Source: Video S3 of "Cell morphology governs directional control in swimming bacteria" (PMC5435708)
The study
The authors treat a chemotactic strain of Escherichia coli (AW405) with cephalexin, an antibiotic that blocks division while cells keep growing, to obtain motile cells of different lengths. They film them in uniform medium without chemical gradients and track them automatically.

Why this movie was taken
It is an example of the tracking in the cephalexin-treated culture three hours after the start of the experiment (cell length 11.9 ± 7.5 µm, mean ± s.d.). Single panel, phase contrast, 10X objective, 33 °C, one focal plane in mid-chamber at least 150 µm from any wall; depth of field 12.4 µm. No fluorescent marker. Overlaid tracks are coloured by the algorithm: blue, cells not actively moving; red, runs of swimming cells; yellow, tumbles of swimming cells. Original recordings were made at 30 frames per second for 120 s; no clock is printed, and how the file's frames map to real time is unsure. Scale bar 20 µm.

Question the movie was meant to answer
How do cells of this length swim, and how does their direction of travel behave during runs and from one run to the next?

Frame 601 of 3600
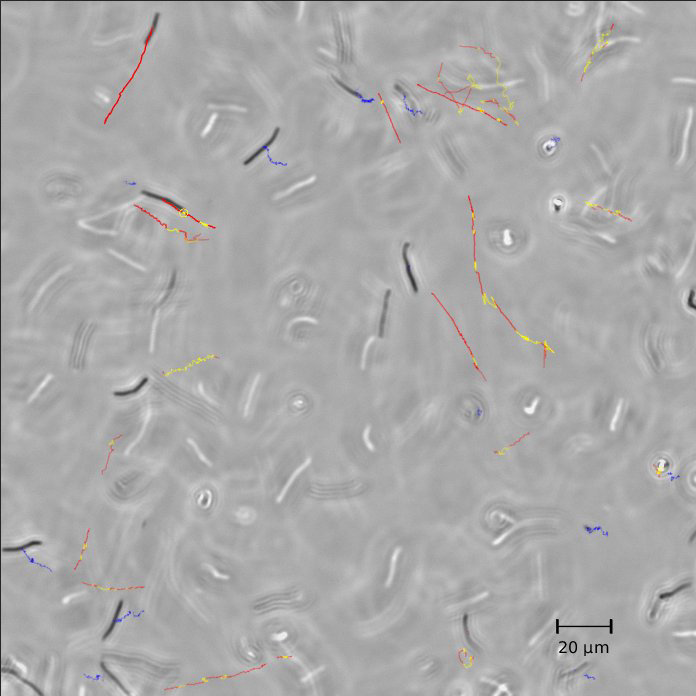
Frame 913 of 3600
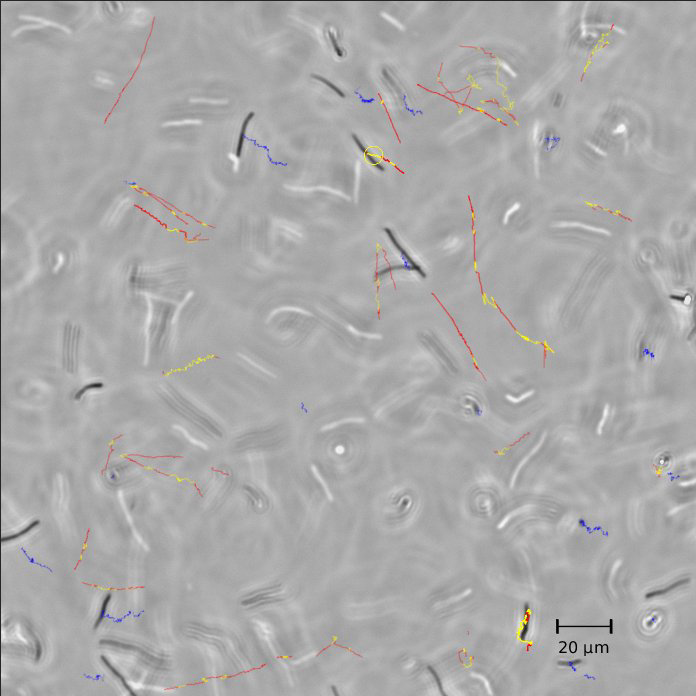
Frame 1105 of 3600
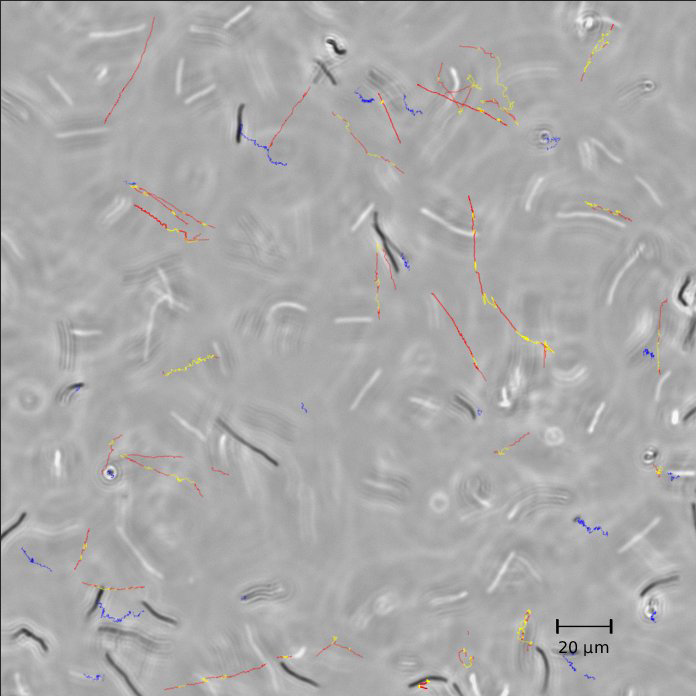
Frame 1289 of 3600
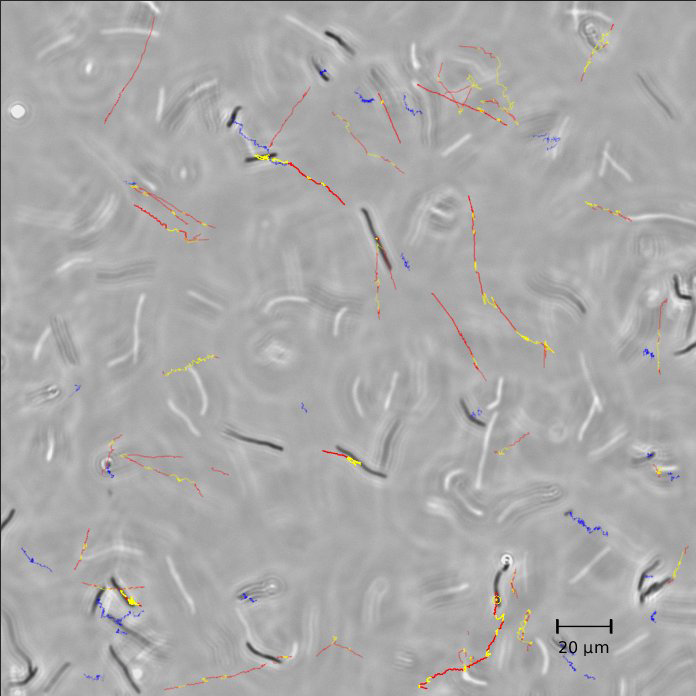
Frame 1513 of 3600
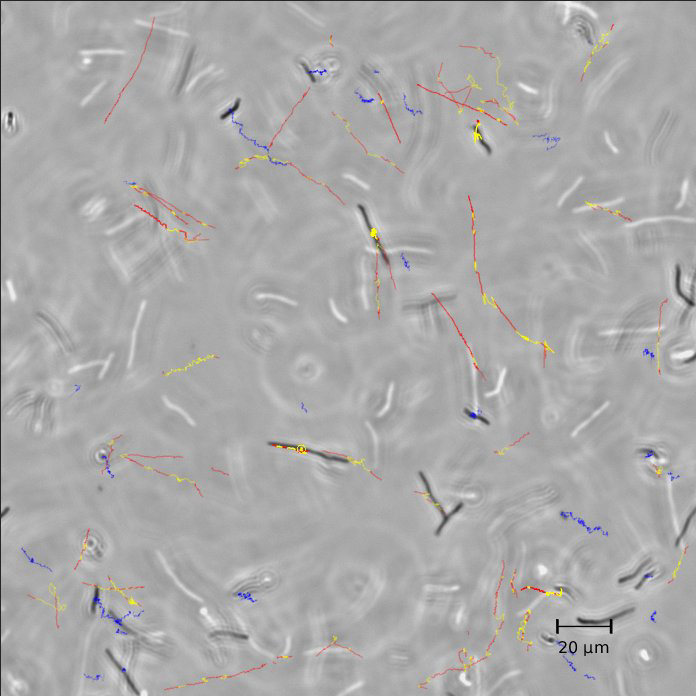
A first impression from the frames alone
Scored tumbles of long cells contain short back-and-forth strokes, so a tumble may be a series of small thrust reversals rather than one random turn. Inside several tumble segments the track folds into short N- or zigzag-shaped strokes a few micrometres long. The filament right of centre repeats this within about 20 µm for roughly ten seconds (if the file is at 30 frames per second). In normal-length E. coli, a tumble is usually pictured as a brief stop with rotation of the body. Here, body drag may resist rotation while motors on different stretches still push along the axis, so net thrust could change sign several times before one bundle wins. The parity of the strokes could then decide whether the cell continues or reverses. The folds are visible; the flagellar cause is inference.

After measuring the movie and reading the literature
Three long bacteria jerk backward during scored "tumbles"
Three bacteria made extra long by an antibiotic make brief backward strokes along their own body axis, mostly where the tracking software scores a tumble; the source paper already describes and plots such back-and-forth movement, although I did not find it counted stroke by stroke.

Do the tumbles of long E. coli hide back-and-forth strokes? Four tests that the general claim needs were not possible here: strokes at 30 fps, a count per complete tumble against length, a control with a usable body axis, and labelled flagella. What follows holds for three cells.

In those three named filaments I fitted a flexible rod, masking the drawn tracks. Movement was along the body: 1.7-2.5 µm rms per 0.2 s against 0.4-0.55 µm across it; a non-motile filament of similar length moved 0.26 µm along its axis. The two ends moved together, though one fitted rod partly ensures that. Eleven short back-strokes of 1.0-5.6 µm were found: eight drawn as tumble, none as run, three without fresh track nearby. The clearest is the turning swimmer at 439-475: back 5.6, forward 6.8, back 4.2 µm, all yellow, then onward. Travel resumed its earlier direction in all eleven, but they were picked as short strokes against the trend. Three longer strokes of the shuttling filament were real reversals across runs and tumbles, and the turning swimmer's first tumble was a real body swing.

The wider evidence is weak. Among automatically picked cells in this movie, turns above 1 µm occurred in five of seven motile but also three of five non-motile, so the smallest strokes are uncertain and frequency is unknown. In the two-hour movie the split was four of five against none of three, over at most 2.6 s per cell, without checking whether the turns lay in tumbles.

The likely cause, inferred, is flagella out of step along a body that drag keeps from rotating; reversal of one bundle would look the same. The paper already offers the ingredients.

Two parts of the interpretation fail. Parity cannot 'decide' the outcome, since on a fixed axis even sign changes mean continuing by definition. And the scoring calls everything that is not a run a tumble and flips orientation to follow travel, so reversals land inside tumbles almost by construction.

The source paper describes back-and-forth movement in elongated cells and cites this very video. It plots tumble angles at 0 and 180 degrees, and Fig. S2c shows a 19 µm cell with two tumbles holding paired angular spikes, where the track continues, and one single spike, where it reverses. Reading the spikes as flips is mine. I found no count of strokes within tumbles there or in the passages of the two other papers opened; the older filament papers were not available.

The movement is real in these cells and largely known. The open remainder is how many apparent stops are two quick reversals.

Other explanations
1. Centroid noise, defocus or partial segmentation. Against: axial steps far above a non-motile filament, both ends move, visible in the frames. For: tip agreement partly built into the fit; non-motile picks cross 1 µm in 3 of 5. About 5% for strokes of 2 µm or more; about 30% for those of 1-1.5 µm.
2. Brownian motion: 0.26 µm rms in one non-motile filament against 1.7-2.5 µm. Under 3%.
3. Collision or fluid pushing by neighbours: crowded field; no dark neighbour touching in the sheets viewed, out-of-focus contact not excluded. About 10%.
4. One bundle reversing as a whole: same track; not separable without labelled flagella. About 30%.
5. Threshold effect: the scoring makes each reversal a tumble and cuts or merges short runs. Explains the yellow label, not the movement; probably contributes.

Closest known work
Nearest, opened: PMC5435708 (source). Same cells, same video; describes reversals between runs and plots what look like paired flips within tumbles. Left as new: only a count of strokes within tumbles, so far 11 strokes in 3 cells.
PMC7326100 (opened, but only abstract and opening passages came back): E. coli head-to-tail reversals without motor switching when jammed, in swarm and bulk-grown cells; differs in trigger and in not concerning antibiotic filaments.
PMC7522084 (opened in keyword passages): forward-backward swimming of E. coli ATCC10798 from a flagellin mutation, with labelled flagella; differs in cause.
PMC7940165 (abstract opening only): simulated bundle formation in elongated peritrichous cells.
The source cites its references 20, 21, 38 and 39 for filamentous E. coli (back-and-forth movement, several bundles, desynchronised flagella). Searches did not find them; not read, and they may contain this.

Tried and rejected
Threshold segmentation with linking was broken up by the overlay: turn rates 0.58 per s motile and 0.37 blue, at least two turns in 49% and 47% of tracks, so it does not separate the groups; S2 gave 2 motile tracks, neither with two turns. First rod fit lost the cells, replaced (turning swimmer restarted with the right length). First S2 fit failed on a path error; one decoding run timed out. Automatic S3 cells: turns above 1 µm in 5 of 7 motile and 3 of 5 non-motile. Automatic cells were chosen for having little overlay near them, not at random, and their strokes were not colour-scored. Parity rejected as arithmetic. Strokes against length or tumble duration not attempted.

